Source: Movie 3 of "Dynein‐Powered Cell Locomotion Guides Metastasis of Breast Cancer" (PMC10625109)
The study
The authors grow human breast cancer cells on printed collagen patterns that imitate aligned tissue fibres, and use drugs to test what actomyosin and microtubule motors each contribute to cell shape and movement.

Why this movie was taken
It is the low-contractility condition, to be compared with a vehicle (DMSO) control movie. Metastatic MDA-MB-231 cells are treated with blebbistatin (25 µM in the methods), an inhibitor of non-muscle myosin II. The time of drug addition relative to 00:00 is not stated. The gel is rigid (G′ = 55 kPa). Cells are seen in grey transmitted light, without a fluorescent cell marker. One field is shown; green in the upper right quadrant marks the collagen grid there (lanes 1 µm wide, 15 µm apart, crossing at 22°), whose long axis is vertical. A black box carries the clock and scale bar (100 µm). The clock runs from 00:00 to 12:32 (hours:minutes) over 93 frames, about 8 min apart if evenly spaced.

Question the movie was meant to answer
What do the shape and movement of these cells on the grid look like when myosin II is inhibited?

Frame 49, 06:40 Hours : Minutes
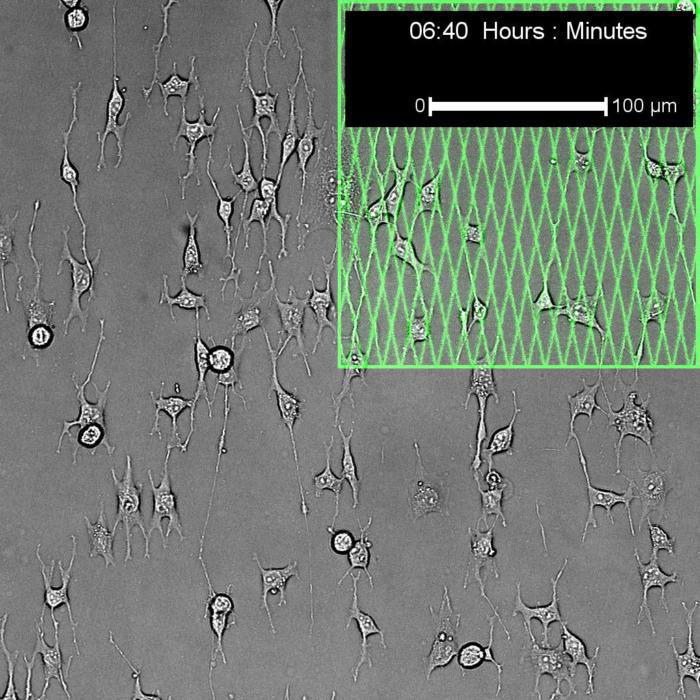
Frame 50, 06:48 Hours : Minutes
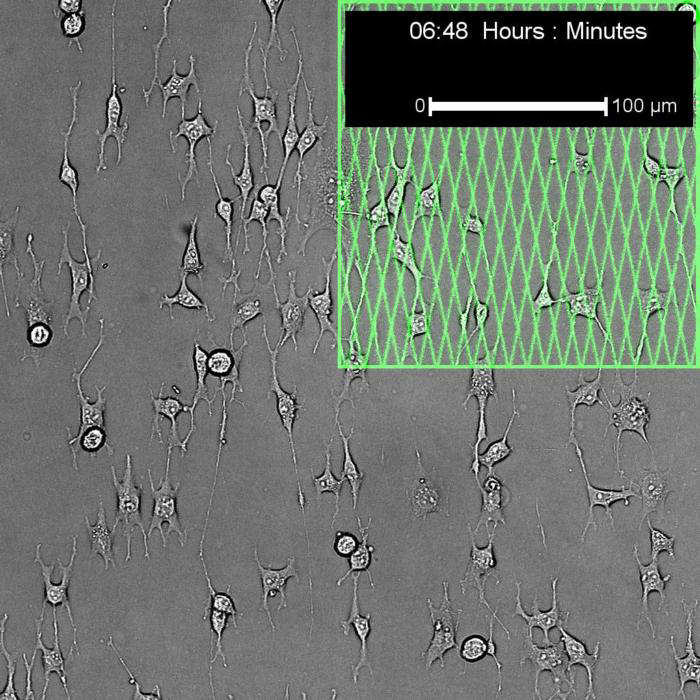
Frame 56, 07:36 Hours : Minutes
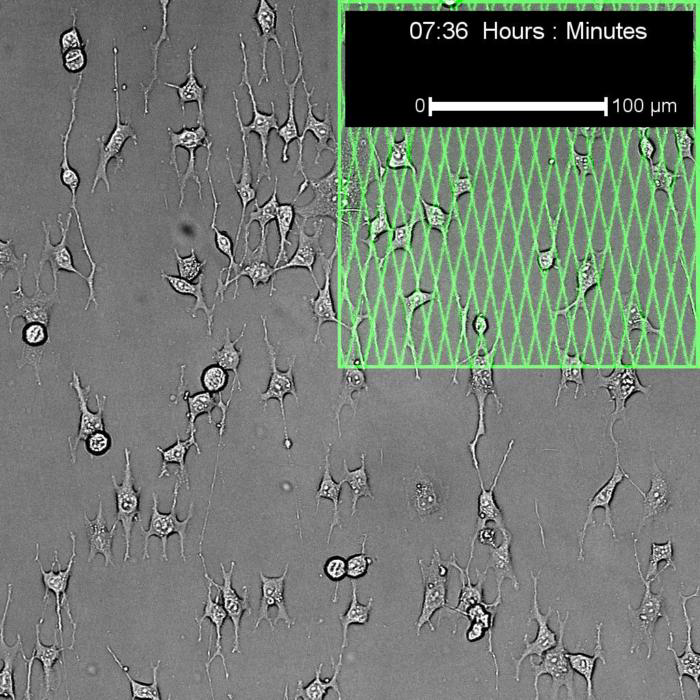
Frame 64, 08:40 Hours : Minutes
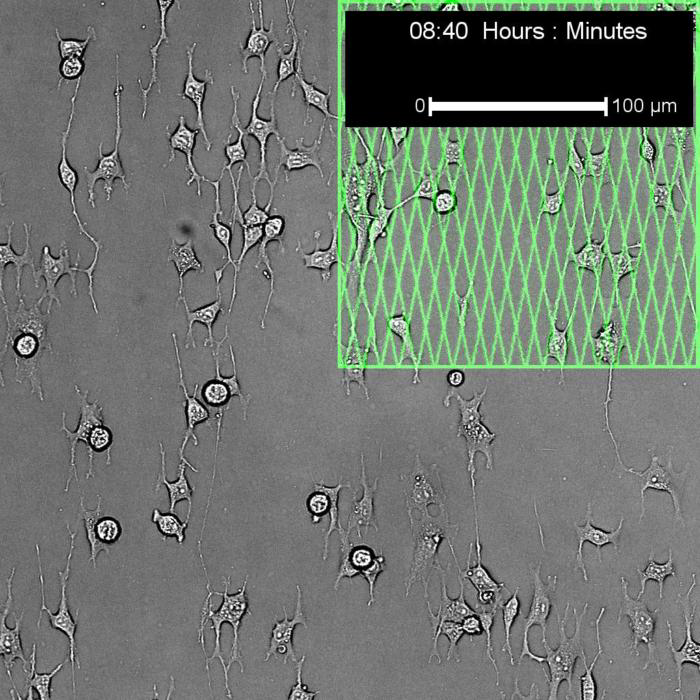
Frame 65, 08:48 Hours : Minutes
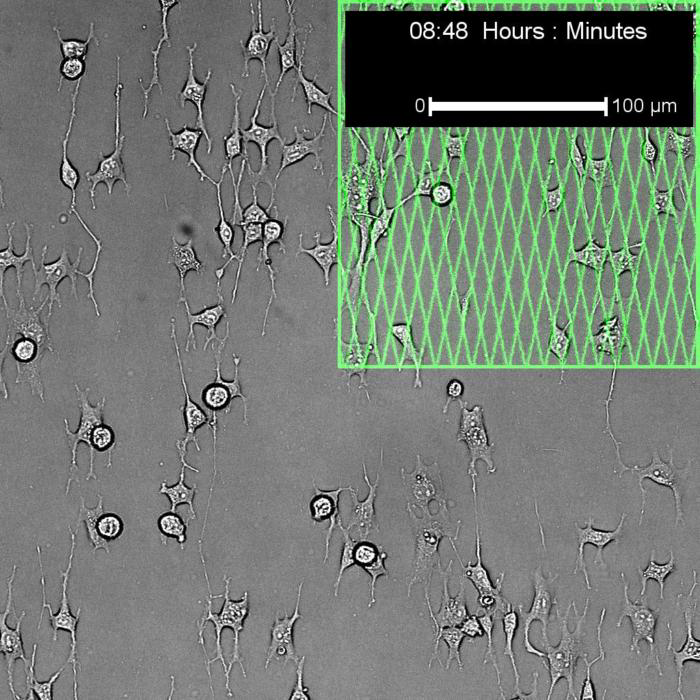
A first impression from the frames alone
Spheres with a central bar persist for hours, a mitosis-like hold that blebbistatin is not usually expected to cause. Seen: several smooth spheres keep a bar-like inner structure for hours. The upper-left one is round from about 05:52 to beyond 11:00. The one left of the grid lasts from 09:04 to 12:32. About a dozen spheres are present at the end against about five at the start. My earlier count gave 10 of 29 round episodes lasting two hours or more, against 2 of 27 in DMSO. Known: blebbistatin classically blocks the furrow, and metaphase arrest is not its usual effect. Inference: low cortical tension on narrow lanes may leave the spindle poorly positioned and keep the checkpoint on. Phototoxicity or drug stress could look the same.

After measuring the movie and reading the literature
Dividing cells stall for hours in blebbistatin
In one blebbistatin movie, 14 of 23 cells that rounded up as if to divide stayed round for two hours or more, against 0 of 17 in one control movie, but whether the drug's block of myosin or drug-plus-light damage causes the stall is untested.

The tests that would settle the cause, a DNA or checkpoint label, a photostable inhibitor or myosin knockdown, and drugged cells kept dark, cannot be run on these movies. What follows is one field per condition, scored by hand and unblinded.

In the control movie, cells round up and divide promptly: 0 of 17 mitotic-looking episodes lasted 2 h, with a median of 0.8 h. In blebbistatin 14 of 23 did, with a median of 4.3 h and a longest completed stay of 6.9 h. Timing matters. The five cells that rounded by 01:28 behaved normally: four split within 1.9 h and one floated off. Of 18 rounding from 02:16 on, 14 stayed round for at least 2 h. That cut was chosen after seeing the data.

At least four of the 14 carry a plain bar like a metaphase plate, most clearly the far-left sphere, frames 42-56, and intermittently the upper-left sphere to the last frame. The sphere left of the grid lasts but has no convincing bar. Five of the 14 end in a split, two of them so blebby that death is possible; two exit without dividing; seven are cut off.

Some measurements weaken the contrast. Unscreened sphere tracks give 16 of 34 against 8 of 47. The longest control objects looked like shrunken cells or an unspread daughter, but one blebbistatin episode I kept is of similarly unclear origin. The harshest recount is 13 of 22 against 4 of 21. Control mitoses also lengthen somewhat late, and late control frames are too bright to show plates well. Movie 5 begins with many spheres after blebbistatin, some with bars, but none can be timed.

The cause is open. Cells become dendritic within 16 min, as after drug addition in Fig. S3a, so myosin was probably inhibited early, and normal early mitoses argue against acute myosin loss as sufficient; n is only five. Accumulating drug and light damage is my leading candidate: light alone prolongs mitosis in RPE1 cells, though by minutes. A true myosin requirement is possible: photostable blebbistatins delay anaphase in U2OS, the nearest published result. The low-tension mechanism is untested, and one study finds excess tension causes delay.

The passages read in the paper do not report a mitotic hold; Figs 2 and S3 do not plot it, although S3c shows many caspase-negative round cells. Fig. 3 was not opened because calls ran out. The useful message is a caution: some round cells in such assays may be stalled mitoses.

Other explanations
1) Accumulated drug and light damage, about 0.5. For: hold in 14 of 18 later vs 0 of 5 early episodes; light alone prolongs mitosis (PMC10620154); blebbistatin is blue-light toxic (PMC4886532 abstract). Against: transmitted light every 8 min, no mass death; exposure per channel unknown.
2) Myosin II requirement, direct or before entry, about 0.35. For: photostable blebbistatins delay anaphase in U2OS (PMC13258745). Against the direct form: 4 of 5 early cells seen to split within 1.9 h; several held cells do align a plate.
3) Low cortical tension on narrow lanes mispositions the spindle (first reader's idea), about 0.1, inside 2. No tension measure and no off-lane control; DMSO cells on the same lanes divide; in PMC6395754 excess tension, not low tension, delays anaphase.
4) Dying or detached interphase cells, about 0.1. Against: plates, smooth outline, late splits. For: no DNA label, most of the 14 lack a scored plate.
5) General imaging stress. DMSO median 0.8 h early (n=7), 1.1 h (n=4), 1.5 h late (n=6), and DMSO cells shrink late; contributes, but does not reach 2 h.
6) Field, density or illumination difference, about 0.15: one field per condition.

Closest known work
Nearest, opened: PMC13258745, which states that para-nitroblebbistatin (citing Booth 2019) and azido-blebbistatin delay congression and anaphase onset in U2OS by blocking perinuclear actomyosin contraction. Same: myosin II inhibition delays anaphase. Left as new: MDA-MB-231 on collagen grids, holds of hours, and the delay appearing only in cells rounding after about 2 h.
PMC10620154 (opened): strong 488 nm light prolongs RPE1 mitosis (about 20 to 29 min) with no blebbistatin; same direction, much smaller.
PMC6395754 (opened): excess cortical tension delays anaphase via the checkpoint; opposite sign to the first reader's mechanism.
PMC4886532 (abstract only): blebbistatin phototoxicity and aggregation above 10 uM.
No MDA-MB-231 report of this hold was found in the open-access abstracts searched.

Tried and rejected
Automatic sphere duration as a mitosis measure: 16 of 34 vs 8 of 47 tracks >=2 h, rejected because shrunken cells and unspread daughters score too; that screening was unblinded. The first reader's 10/29 vs 2/27 is not reproduced exactly. Bar as a universal feature: rejected, clear in at least 4 of 14, weak in the sphere left of the grid. Sphere count 'five to a dozen' as mitotic rise: several starting spheres are shrunken or respreading cells. Simple cytokinesis block: rejected as the main picture, since cells split at frames 11, 17, 23, 56 and 70; binucleation not scored. Low tension as sufficient cause: not supported. Movie 7: too coarse and crowded to score.

